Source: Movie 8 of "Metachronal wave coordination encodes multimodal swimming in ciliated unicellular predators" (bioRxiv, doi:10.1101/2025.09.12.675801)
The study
The authors film freely swimming cells of the ciliate Didinium nasutum at high speed and combine this with a hydrodynamic model, to relate how cilia beat and coordinate to how the cell moves. The cell is nearly spherical, with a proboscis at its anterior end and two bands of cilia around its circumference, one anterior just below the proboscis and one at the midsection. Neighbouring cilia beat with a phase difference, forming metachronal waves that travel along the bands.

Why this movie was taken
It is one of the recordings in which ciliary activity and the motion of the whole cell can be followed together. One unlabelled, untethered cell is seen in a single panel by DIC microscopy (20x objective, 1000 frames per second); there is no fluorescent marker and no stated treatment. The printed clock runs from 0 to 359 ms over 360 frames, about 1 ms apart. Scale bar 30 µm. Cell ends and bands are not labelled in the frames.

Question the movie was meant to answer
How do ciliary beating, the metachronal wave and the cell's movement behave over this interval, and how are they related in time?

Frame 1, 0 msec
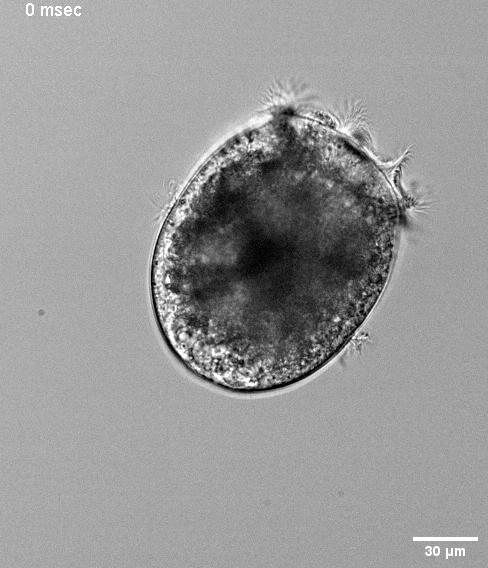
Didinium nasutum is a single-celled hunter that swims with two rings of cilia, one below the proboscis and one around its middle. In ciliates generally, dynein motors slide the axonemal microtubules to bend each cilium through a power stroke and a recovery stroke. Small phase lags between neighbours turn these strokes into metachronal waves, which keep some cilia pushing on the water at every moment. Where viscosity dominates, as it does at this scale, a cell should stop almost at once when thrust ceases, so its movement should closely report ciliary force. In Paramecium, membrane potential and calcium set beat direction (PMC9946239), but neither is measured here. The recording asks how beat, wave and cell motion change relative to one another.

The cell is a plump ovoid, roughly 100 by 130 µm, packed with dense cytoplasm. Small ciliary tufts on opposite flanks probably mark the midsection band in profile. A parallel row of larger tufts crosses one end of the long axis, so I take that end as anterior, although no proboscis stands out clearly. The anterior cilia are fanned in some places and bunched and inclined in others, consistent with neighbours at different phases of the beat. A single frame cannot show whether they are beating, which way the wave runs, or whether the cell is moving.

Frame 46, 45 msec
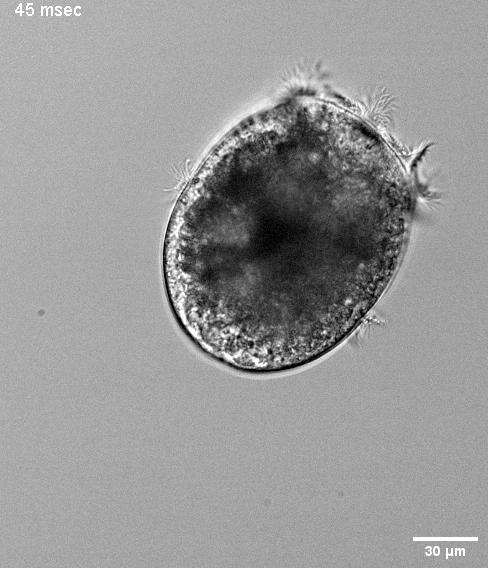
The Didinium is swimming, carried toward the end I took as anterior by cilia that beat in a travelling metachronal wave. It advances about 11 µm in 45 ms, roughly 240 µm/s, close to its long axis, which fits forward swimming and supports the assigned polarity. Its cytoplasmic landmarks keep their arrangement, so it barely turns or rolls. More of the distance seems to fall in the first half, a possible slowing that needs later confirmation.

In the anterior band, the fanned groups shift circumferentially from one shoulder toward the other, and by about 22–30 ms a new fan follows at the first shoulder. A similar pattern returns after some 35–40 ms, suggesting a beat near 25–30 Hz. The wave thus runs across the swimming direction: each cilium's power stroke probably pushes water rearward, while phase lags pass the stroke sideways and even out thrust. The midsection tufts also change shape, so both bands are active.

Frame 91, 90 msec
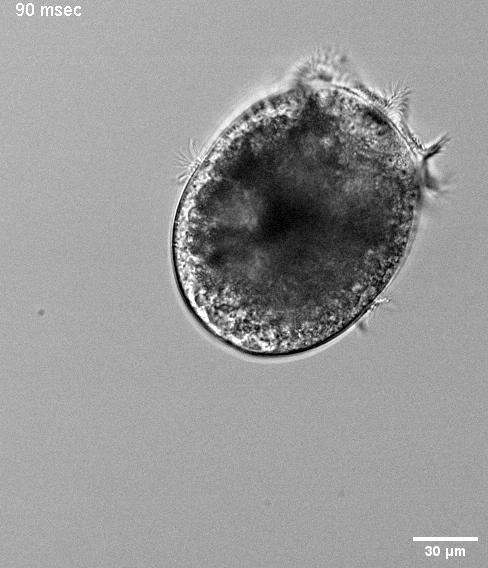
The Didinium keeps swimming forward, but probably a little more slowly: it covers about 8 µm in 45 ms, near 185 µm/s, against roughly 230 before. Because the cell has almost no coasting at this scale, real slowing would mean less net ciliary thrust, though the difference is small enough to need confirming. Its path stays close to the long axis and its cytoplasmic landmarks hold their arrangement, so there is still little turning or roll.

The anterior wave keeps its direction. One fan of cilia leaves the first shoulder and crosses the front while a successor appears behind it, and the pattern repeats about every 39–40 ms, a beat near 25–26 Hz. Successive fans lie about 30–36 µm apart in projection, so the wave runs near 0.9 mm/s, several times faster than the cell. With beat rate and wave direction apparently unchanged, any lost thrust would more likely come from stroke shape or angle, which remains a guess.

The midsection tufts uncurl, sweep rearward while extended and then fold again, as expected of a power stroke that drives the cell forward. They repeat after roughly 42–48 ms, so this band seems to beat slightly more slowly than the anterior one.

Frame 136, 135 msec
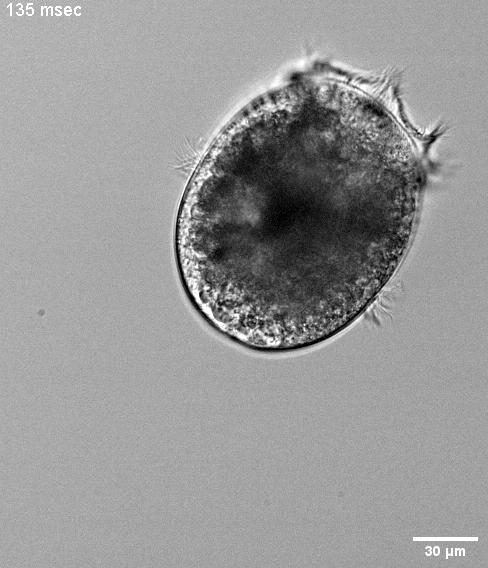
The Didinium loses its forward drive and comes to a stop while its ciliary wave stalls. It advances only about 3 µm in 45 ms: speed falls from about 160 to below 90 µm/s near 95 ms and reaches zero by about 125 ms, with the first hint of backward drift at the end. This confirms the earlier hint of slowing. Its outline stays sharp and its cytoplasmic landmarks barely turn, so tilting or swimming out of the plane is an unlikely explanation.

The anterior wave still runs from the first shoulder across the front at first, but its period lengthens from about 39 to 42–45 ms, near 23 Hz. So small a fall in beat rate cannot explain losing half the speed by 100 ms, so the power stroke has probably weakened or turned away from rearward. From about 125 ms the fan at mid-front barely advances. Cilia between fans bend over into long bundles near the first shoulder, and both midsection tufts stay splayed after their rearward sweep instead of folding promptly, so stroke cycles seem to be pausing in both bands. In Paramecium, calcium entry redirects the stroke (PMC9946239); a similar signal here is only a guess.

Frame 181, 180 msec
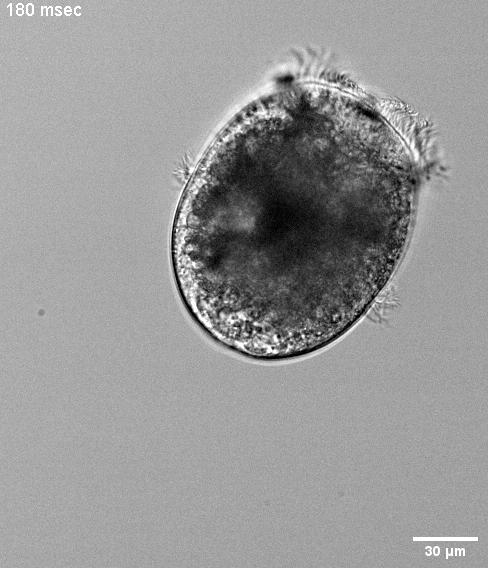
The Didinium backs away, slowly and haltingly at first, so its cilia have begun to reverse their net thrust. It drifts backward at about 60–120 µm/s until about 158 ms, almost stops again near 160–170 ms, then reaches roughly 180–250 µm/s by the end, for a net retreat of about 3.5 µm along nearly the same axis. Its outline and cytoplasmic landmarks keep their arrangement, so it backs up without turning around.

The anterior cilia reorganise after this drift begins. The stalled fans hold their places until about 145 ms, then collapse by about 150–158 ms as the cilia lean over in a continuous layer. From about 161–165 ms a broad array of curved, separated cilia rises at mid-front and shifts back toward the first shoulder by 177 ms, so the metachronal wave has probably reversed too, though another cycle is needed. One midsection tuft leans anteriorly by about 165–176 ms, while the other stays splayed and hooked, so the switch may not be simultaneous around the cell.

The wave's pause and the slowing thus look like the lead-in to reversal: cilia first stop passing the stroke along, then restart in a new pattern. Calcium entry through voltage-gated channels drives such reversals in Paramecium (PMC9946239); it is plausible here, and the trigger is not visible.

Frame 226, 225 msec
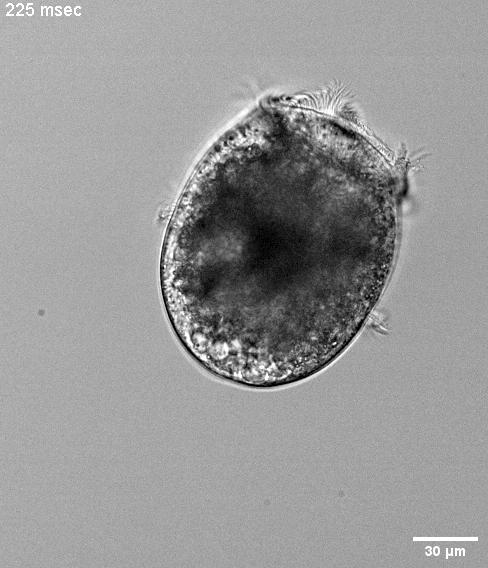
The Didinium is now in sustained backward swimming, and its anterior cilia have settled into a metachronal wave running the opposite way. The cell retreats about 13 µm in 45 ms, roughly 290–300 µm/s, faster than its earlier forward swimming, and its speed rises in pulses rather than smoothly. Both bands and the internal landmarks tilt together by about 5°, so the cell also turns slightly, probably because the reversed thrust is unequal around it.

Successive anterior fans cross the front back toward the first shoulder, with a successor about 24–30 ms behind. This supports the suspected wave reversal and puts the beat near 36 Hz, against about 25 Hz during forward swimming. Fans at mid-front lie about 35–45 µm apart in projection, not clearly wider than before, so the wave runs near 1.3 mm/s. One midsection tuft folds, extends by about 200 ms and sweeps toward the anterior end by 204–208 ms, opposite to its earlier rearward sweep, so this band's stroke has reversed on at least that flank.

Reversal is therefore a switch to another organised pattern, with changed stroke, wave direction and rhythm. Shared electrical or calcium signalling could switch both bands, with hydrodynamic coupling helping to re-establish the phase lags, but neither is tested here.

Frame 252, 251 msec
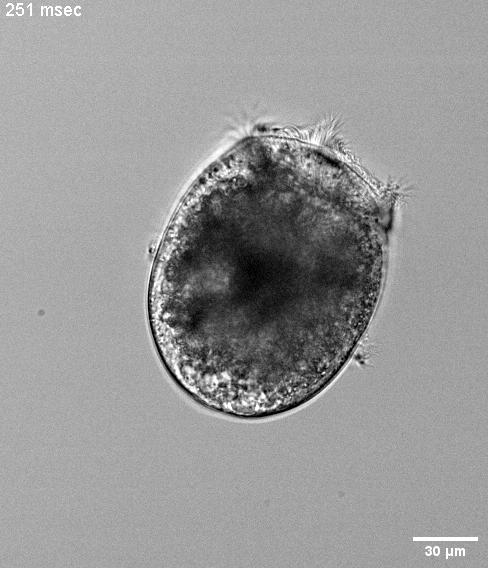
The Didinium is swimming backward about twice as fast, while its anterior cilia repeat the reversed wave at an unchanged rate. It retreats about 16 µm in 26 ms, close to 600 µm/s against an average near 300 before, and well above its earlier forward speed. The speed surges to about 700 µm/s near 232 ms, dips near 244 ms and recovers, so thrust still varies within the beat. The path stays near the long axis and landmarks turn by only about 1°, so the small turn seen earlier is fading; thrust around the cell is probably better balanced now.

One anterior fan travels to the first shoulder while its successor comes off the opposite shoulder, almost reaching the same starting place by 251 ms. That makes the beat roughly 35–37 Hz, and confirms the wave reversal through another cycle. Faster beating therefore cannot explain the added speed. More cilia may have completed the switch, or each power stroke may now be aimed more squarely forward; the frames cannot separate these. Midsection tufts alternate between splayed and compact, and one again sweeps anteriorly near 228–232 ms, about 28 ms after its previous sweep.

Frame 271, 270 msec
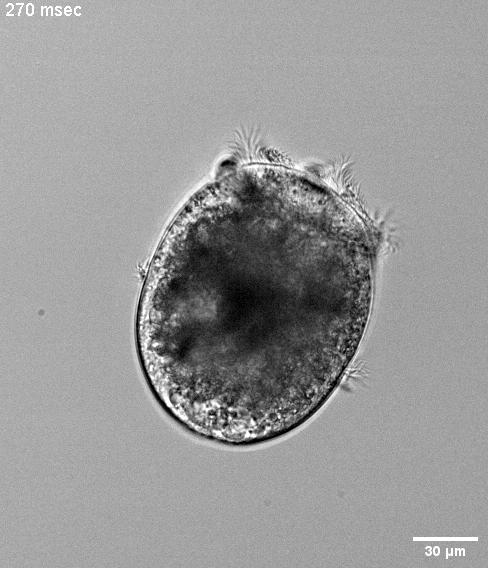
The Didinium is still gaining speed in reverse, and its rear-directed motion now exceeds three times its early forward speed. It retreats about 14 µm in 19 ms, averaging roughly 740 µm/s and climbing from about 600 to nearly 900 µm/s by the end. Its landmarks turn by only about 1°, so almost all the thrust goes into backing straight up. A cell this size should reach a new steady speed within a few milliseconds of a thrust change. The climb over tens of milliseconds therefore reflects growing ciliary force rather than inertia, although within one beat the late rise could also be a stroke-phase fluctuation, like the smaller surge near 232 ms.

One anterior fan crosses about 30 µm toward the first shoulder, two-thirds of the way to its predecessor's place, and a successor rises near the opposite shoulder. That keeps the beat near 35–36 Hz and the wave near 1.2–1.4 mm/s. Both midsection tufts splay by about 257 ms, and one then folds back while the other stays open, so that band is also cycling. With rhythm and wave steady, stronger or better-aimed strokes probably supply the extra thrust.

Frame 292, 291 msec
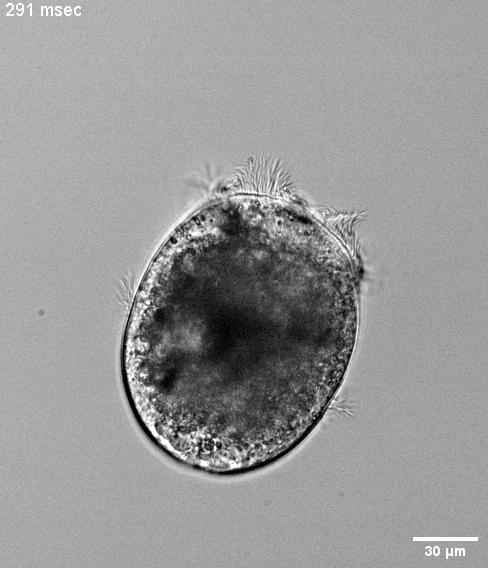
The Didinium keeps backing up fast, but its speed now pulses instead of climbing. It retreats about 15–16 µm in 21 ms, averaging roughly 750 µm/s: from a peak near 890 µm/s it slows to about 640 by 284 ms, then recovers to about 710. The surge just before 270 ms was therefore partly a within-beat fluctuation, so the phase lags do not fully smooth the thrust. Movement stays along the long axis and the landmarks hold their orientation, so thrust remains balanced.

The reversed wave continues. One anterior tuft opens into a broad, upright fan while moving toward the first shoulder, around two-thirds of the way to its predecessor's place. Its successor follows about 40 µm behind, and fans repeat after about 28–29 ms, giving roughly 35 Hz and 1.2–1.4 mm/s.

One midsection tuft stays folded until about 277 ms, extends outward by 284 ms, then leans toward the anterior end. An extended sweep in that direction would push water forward and the cell backward, so it is probably a redirected power stroke, supporting reversal in both bands.

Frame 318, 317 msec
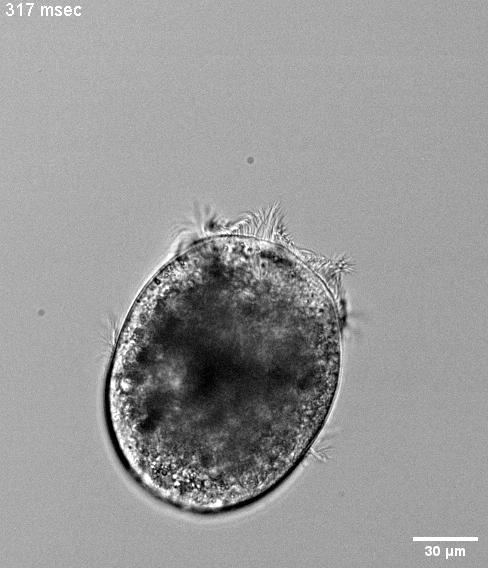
The Didinium sustains fast backward swimming, with little sign of recovery toward forward motion. It retreats about 20 µm in 26 ms, averaging roughly 780 µm/s, with another surge to about 880 µm/s near 300 ms and a fall to about 740 by 312 ms. This surge comes about 33 ms after the previous one, close to the beat period, so thrust is probably pulsing with the ciliary cycle. Landmarks turn by only about 1°, but granules near the posterior end begin to change focus, so a slight pitch or roll may be starting.

The anterior fans still travel toward the first shoulder. The successor covers about 37 µm, and fans repeat after about 28–30 ms, implying about 34–35 Hz and 1.2–1.3 mm/s. Beat rate is thus much the same as early in the reversal while average speed has more than doubled, strengthening the case that stroke shape, aim or number of engaged cilia, rather than frequency, supplies the extra force.

One midsection tuft folds by 300–304 ms, re-extends by about 308 ms and leans anteriorly again by 313–317 ms. This repeats its redirected stroke after roughly 26–30 ms, close to the anterior rhythm. Both bands thus share a similar tempo, perhaps through common signalling, although fixed phase locking is not established.

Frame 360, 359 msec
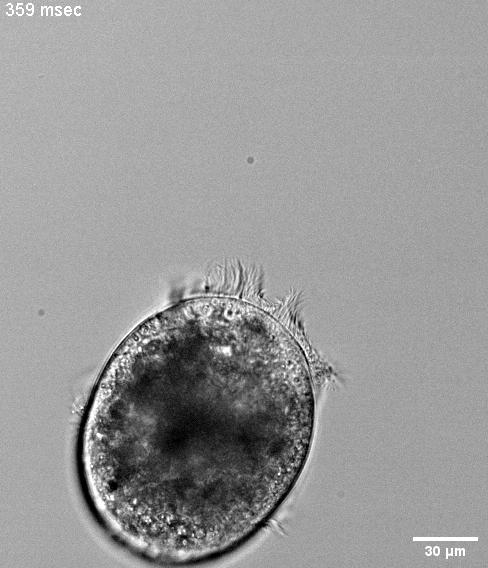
The Didinium keeps swimming backward to the end of the recording, so the reversed state has now lasted about 200 ms without a return to forward motion. It retreats about 30 µm in 42 ms, averaging roughly 700 µm/s, but slows from nearly 800 µm/s around 330 ms to about 610 by the end; whether this is another pulse or the start of recovery cannot be told. Its axis swings back by about 4°, its projected length shrinks by a few percent and different cytoplasmic granules come into focus, so the cell is probably also pitching or rolling slightly.

The anterior wave still runs toward the first shoulder. Fans repeat after about 30–33 ms, roughly 30–33 Hz, at most slightly slower than before and still faster than the 25 Hz of forward swimming. They crowd closer together near the first shoulder, which the change in tilt could partly explain. The rhythm is only about 1.3 times the forward one, yet the cell moves about three times faster in the opposite direction, so stroke direction and shape probably matter more than frequency for its thrust.

One midsection tuft folds, extends by 338 ms and leans anteriorly by 345 ms, repeating its redirected stroke after about 29 ms. Sustained calcium signalling could hold both bands in reverse, but remains untested.

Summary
Didinium swims by combining ciliary strokes, which push on the water, with phase lags that pass those strokes around its bands as metachronal waves. At this scale inertia is negligible, so cell velocity closely reports net ciliary thrust. From 0 to 90 ms the cell swam forward at about 230, then 185 µm/s, with an anterior beat near 25 Hz and midsection cilia sweeping rearward. Speed dropped from about 95 ms and reached zero by about 125 ms, when the anterior fans stalled. The cell then drifted slowly backward; the fans collapsed into a continuous layer at about 150–158 ms, and a first array travelled the other way at 161–177 ms. The opposite wave was evident by 225 ms and confirmed by 251 ms, with a beat near 35–36 Hz, and midsection cilia now swept toward the anterior end. Backward speed rose in pulses from about 300 to an average of 700–800 µm/s, with surges near 890, and was about 610 at the end. The cell backed up along nearly the same axis, turning about 7° and later partly back, with slight pitch or roll.

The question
The movie answers the question in large part. Swimming direction, anterior wave direction and the midsection stroke seen on the flanks all reverse. The order is: forward speed falls (from 95 ms), the wave stalls as the cell stops (about 125 ms), slow retreat starts (about 135 ms), the fans collapse (150–158 ms), the first reversed array passes (161–177 ms), and backward speed then climbs until about 270 ms. The wave therefore pauses before it reverses, and thrust begins to turn before the new wave is running. Speed does not follow beat frequency alone. Stroke reversal of individual anterior cilia was not traced, so its exact timing relative to the wave remains unresolved. Midsection wave direction, the trigger and return to forward swimming are not shown.

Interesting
First, the cell swam about three times faster backward than forward although the beat was only about 1.4 times faster, and backward speed more than doubled at a nearly constant beat near 35 Hz. Stroke shape or aim, or recruitment of more cilia, could set thrust. I am confident of the mismatch, less so of its cause. Tracing individual cilia and measuring flow by particle velocimetry would test it.

Second, thrust kept growing for nearly 100 ms after the first reversed array passed, far longer than inertia allows. In Paramecium, ciliary calcium channels activate within a few milliseconds and calcium entry reorients the stroke (PMC9946239). Here calcium might build up gradually, or cilia might switch in sequence around the bands; one flank's midsection tuft leaned anteriorly while the other was still splayed, which favours sequence. I am moderately sure of the ramp; the mechanism is a guess. High-speed calcium imaging with voltage recording, and varied external calcium, could separate these.

Third, backward speed pulsed between about 640 and 890 µm/s every 30–34 ms, close to but perhaps slightly longer than the 28–29 ms beat. Metachronal lags therefore do not fully smooth the thrust, perhaps because few wavefronts fit around each band or the two bands push partly in step. Confidence is moderate, because only a few pulses were seen and the cell began to tilt. Recording both bands over many beats, alongside cell velocity, would test it.

